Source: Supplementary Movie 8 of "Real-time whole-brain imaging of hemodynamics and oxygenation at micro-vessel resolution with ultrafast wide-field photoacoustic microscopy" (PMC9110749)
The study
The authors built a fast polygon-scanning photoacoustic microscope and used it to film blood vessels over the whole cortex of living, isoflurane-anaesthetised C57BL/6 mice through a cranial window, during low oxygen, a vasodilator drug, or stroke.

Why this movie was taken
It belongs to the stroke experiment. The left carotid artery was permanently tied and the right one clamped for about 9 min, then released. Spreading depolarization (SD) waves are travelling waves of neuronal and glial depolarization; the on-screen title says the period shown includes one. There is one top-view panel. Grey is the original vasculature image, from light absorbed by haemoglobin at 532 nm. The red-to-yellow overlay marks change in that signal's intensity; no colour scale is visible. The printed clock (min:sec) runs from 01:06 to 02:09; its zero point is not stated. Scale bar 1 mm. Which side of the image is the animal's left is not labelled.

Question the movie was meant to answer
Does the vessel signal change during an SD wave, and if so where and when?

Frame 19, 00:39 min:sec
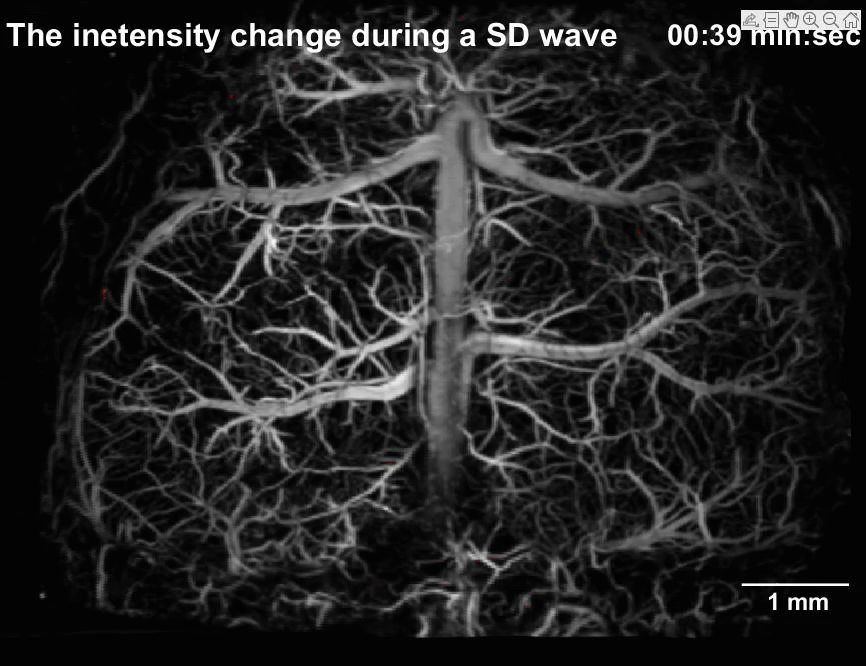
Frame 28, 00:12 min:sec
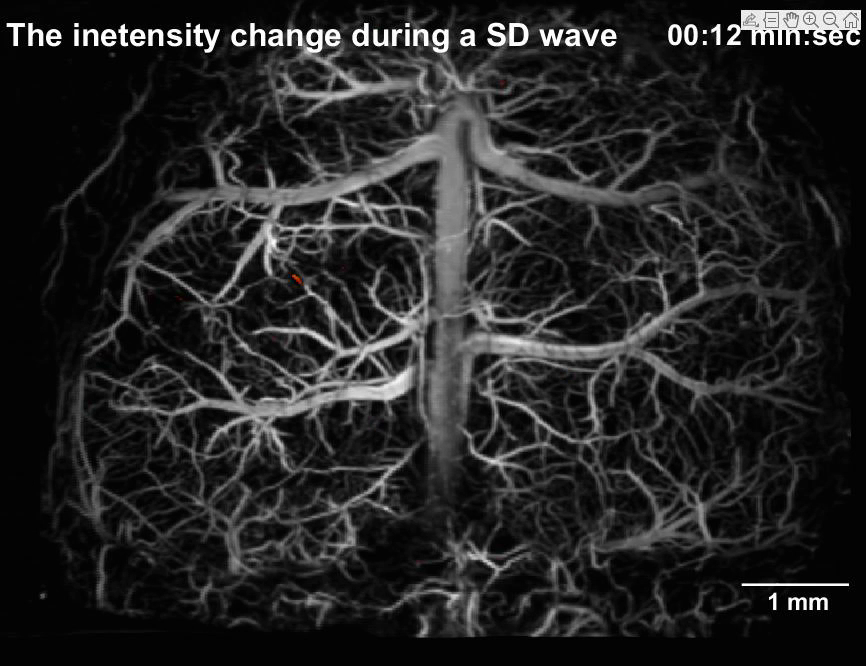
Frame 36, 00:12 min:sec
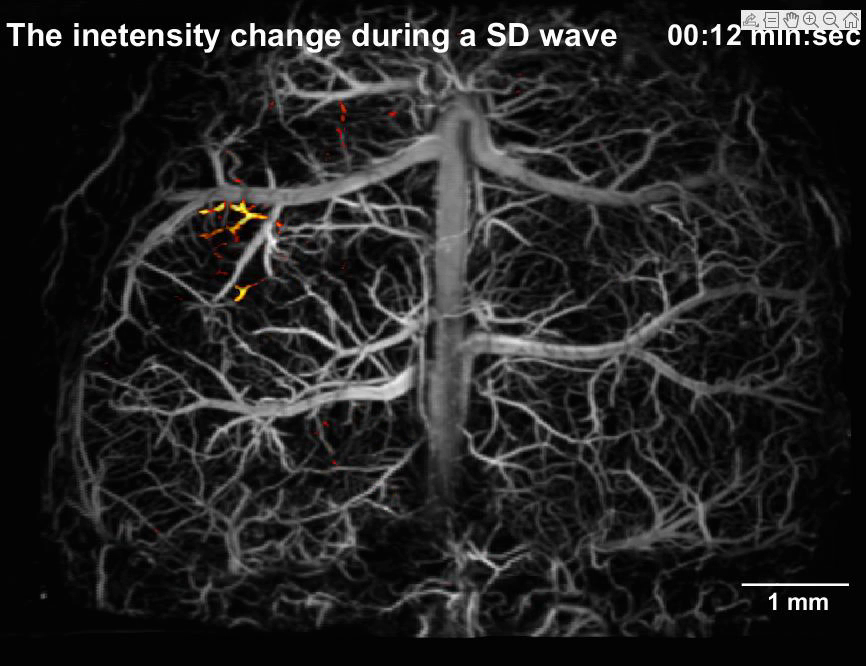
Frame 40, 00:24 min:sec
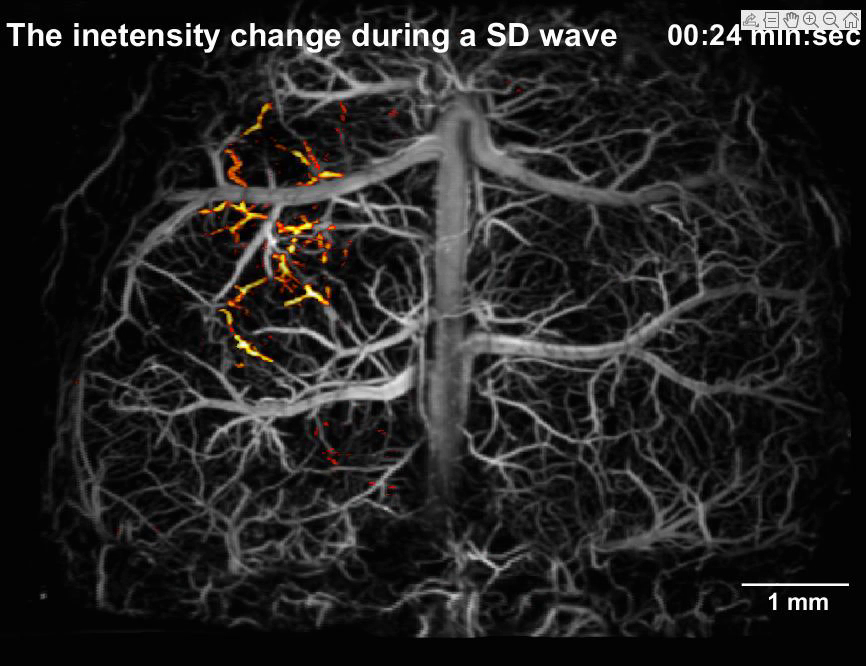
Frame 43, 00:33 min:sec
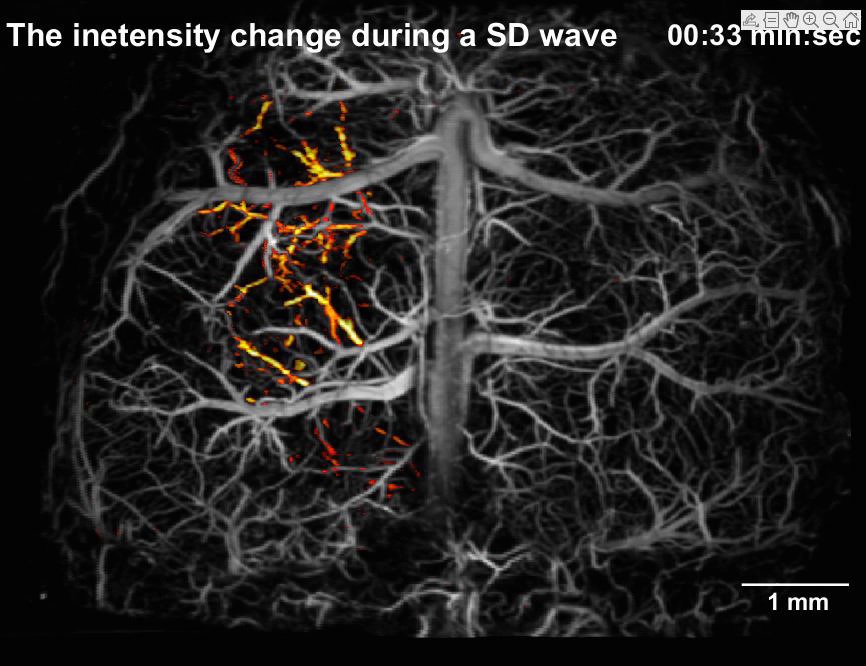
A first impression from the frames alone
A single vessel segment loses haemoglobin tens of seconds before the wave, and the wave later recruits vessels beside it. The frames show this segment flagged in the same place at frames 23, 24, 26, 28 and 30. It weakens around clock zero, when the main response starts about 1 mm away. By frames 39-40 vessels right next to it, including the near end of the forked vessel, are strongly recruited. Random noise would not be expected to stay in one place and deepen smoothly. My inference is that a poorly supplied arteriole, or red cell stalling, marks a focal supply-demand mismatch before SD. A pre-wave vascular hot spot that is not the wave's origin would be informative, because supply-demand mismatch is a proposed trigger of SD. A small lateral or depth shift of a fine vessel remains possible.

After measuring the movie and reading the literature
A short vessel empties before one brain wave
In one mouse after stroke, a short brain vessel really does fade from view before a depolarization wave, but this clear fade came before only one of five waves and the vessel also emptied and refilled again after later waves, so it is not shown to be a warning sign.

The first reader saw one short vessel in the stroke hemisphere lose signal before a spreading depolarization (SD), and suggested a local supply-demand mismatch ahead of the wave. Flow, vessel calibre, wall tone and depth shift could not be tested, so the cause remains open.

The fade is real in this movie. The grey image is live, and in it the segment falls smoothly to background between frames 10 and 22, before the overlay flags it continuously. A parallel vessel about 60 um away and the fork beside it hold steady. No other patch loses 30% in that period, and no contralateral patch loses 20%. It then refills, brighter and about 20 um to one side, shortly before the wave empties it with its neighbours. It was not quite alone: smaller spots on the same side are flagged a little later, and a second vessel about 0.4 mm away fades at the same time.

The long movie of the same recording, registered to this one, shows the segment across all five waves. A clear separate fade precedes one of five, the fourth; none precedes the first three, and the fifth is ambiguous. After the third wave the segment empties and refills several times, including two off-periods after the fifth wave with no wave following, and then stays filled. It toggles four times late and never early. Pixels toggling three or more times number 69 on the stroke side and 9 on the other, with 1 or fewer earlier and 8 or fewer in controls.

Some measurements go against me. Only the fade before the fourth wave starts from a stable state; the others lie close to waves and may be slow recovery. Of three toggling clusters, only this one is clean. Simpler dip counts were higher on the opposite side. The authors' 'fourth SD' label appears before the fade ends. A warning role is thus not supported, but not excluded for this wave.

Loss of 532 nm signal implies less haemoglobin (inference). Closure and red-cell exclusion are not separated, and sparse scanning with learned upsampling leaves a small-shift artefact possible.

Fig. 5 and the text read do not report it; Fig. S9 was not seen as an image. The nearest paper opened describes repeated stalling in a subset of capillaries; constriction and stalling after SD are also known. What is left as new is the timing in one vessel of one animal. Native-resolution traces in all stroke animals would settle it.

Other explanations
1. Pre-SD supply-demand mismatch (~12%, raised from 5%). For: the fade precedes SD4; a second vessel about 0.4 mm away and a few small left-side spots also decline then. The on-screen 'fourth SD' label is absent at 1303 and present at 1312, so the authors' labelled event overlaps the end of the fade. The off-period after SD4 (1333-1348) also comes before SD5. Against: 0 of 3 clear fades before SD1-SD3, off-periods after SD5 with no wave, origin about 0.85 mm away, refilling before invasion.
2. Slow or relapsing recovery from the previous SD, with no separate instability (~12%). For: most off-periods are close to a wave. Against: the pre-SD4 fade follows about 100 s of stable signal (1261-1294, at ~3 s per frame).
3. Lateral or depth shift, or upsampling (~13%). For: 15-19 um scan step and learned upsampling; the refilled peak is ~20 um to one side; Movie 6 is the same recording and cannot exclude it. Against: stable neighbour 6 px away, negligible global shift, late toggling mainly on the stroke side.
4. Overlay, compression or noise (~3%). Against: grey falls before colour, seen in two encodings, null test.
Constriction versus red-cell exclusion is a mechanism question inside the best explanation and is not decided; profiles do not resolve calibre.

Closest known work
Nearest: PMC10495839 (opened by keyword), two-photon capillary stalling in mice. Same: a subset of vessels interrupts repeatedly, and stalls increase after stroke (2 older mice, 1 week later). Differs: theirs are stationary red cells, mostly <8 s; here haemoglobin signal disappears for tens of seconds within minutes of repeated SDs.
PMC6971292 (opened by keyword): SD constricts precapillary sphincters for long periods, occasionally with stalled red cells. Same: focal block after SD. Differs: potassium-triggered SD, no stroke, no on/off cycling in the passages read.
PMC7067739 (opened by keyword): pial collaterals reverse, narrow and fail over hours after MCA occlusion in rats. Differs: no minute-scale blinking in the passages read.
PMC12340613, PMC9057602: abstracts only.
Left as new: only the timing, one segment in one animal emptying and refilling between late SDs. The mismatch-trigger idea is from memory; its original paper was not found.

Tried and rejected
Global drift and display-only artefact: rejected. Simple two-frame dip counts in Movie 6 went against a left-sided effect (SD3-4: 20 left, 75 right components; SD4-5: 44 left, 71 right; after SD5: 41 left, 73 right). I attribute this to a slow right-sided decline, an inference, and used down-up toggles instead. Counts of >=1 toggle early are similar on both sides (1049 left, 1125 right), and >=2 late (596 left, 39 right) may include wave recovery, so only >=3 is used; the threshold was chosen after seeing the data. sO2: strict threshold none before frame 39, looser one 2-4 px at frames 31-32, so no oxygen claim. Movie 7 close-up appears to show other regions. My first version said neighbours were all unchanged and gave the trigger rival 5%; both are corrected here.

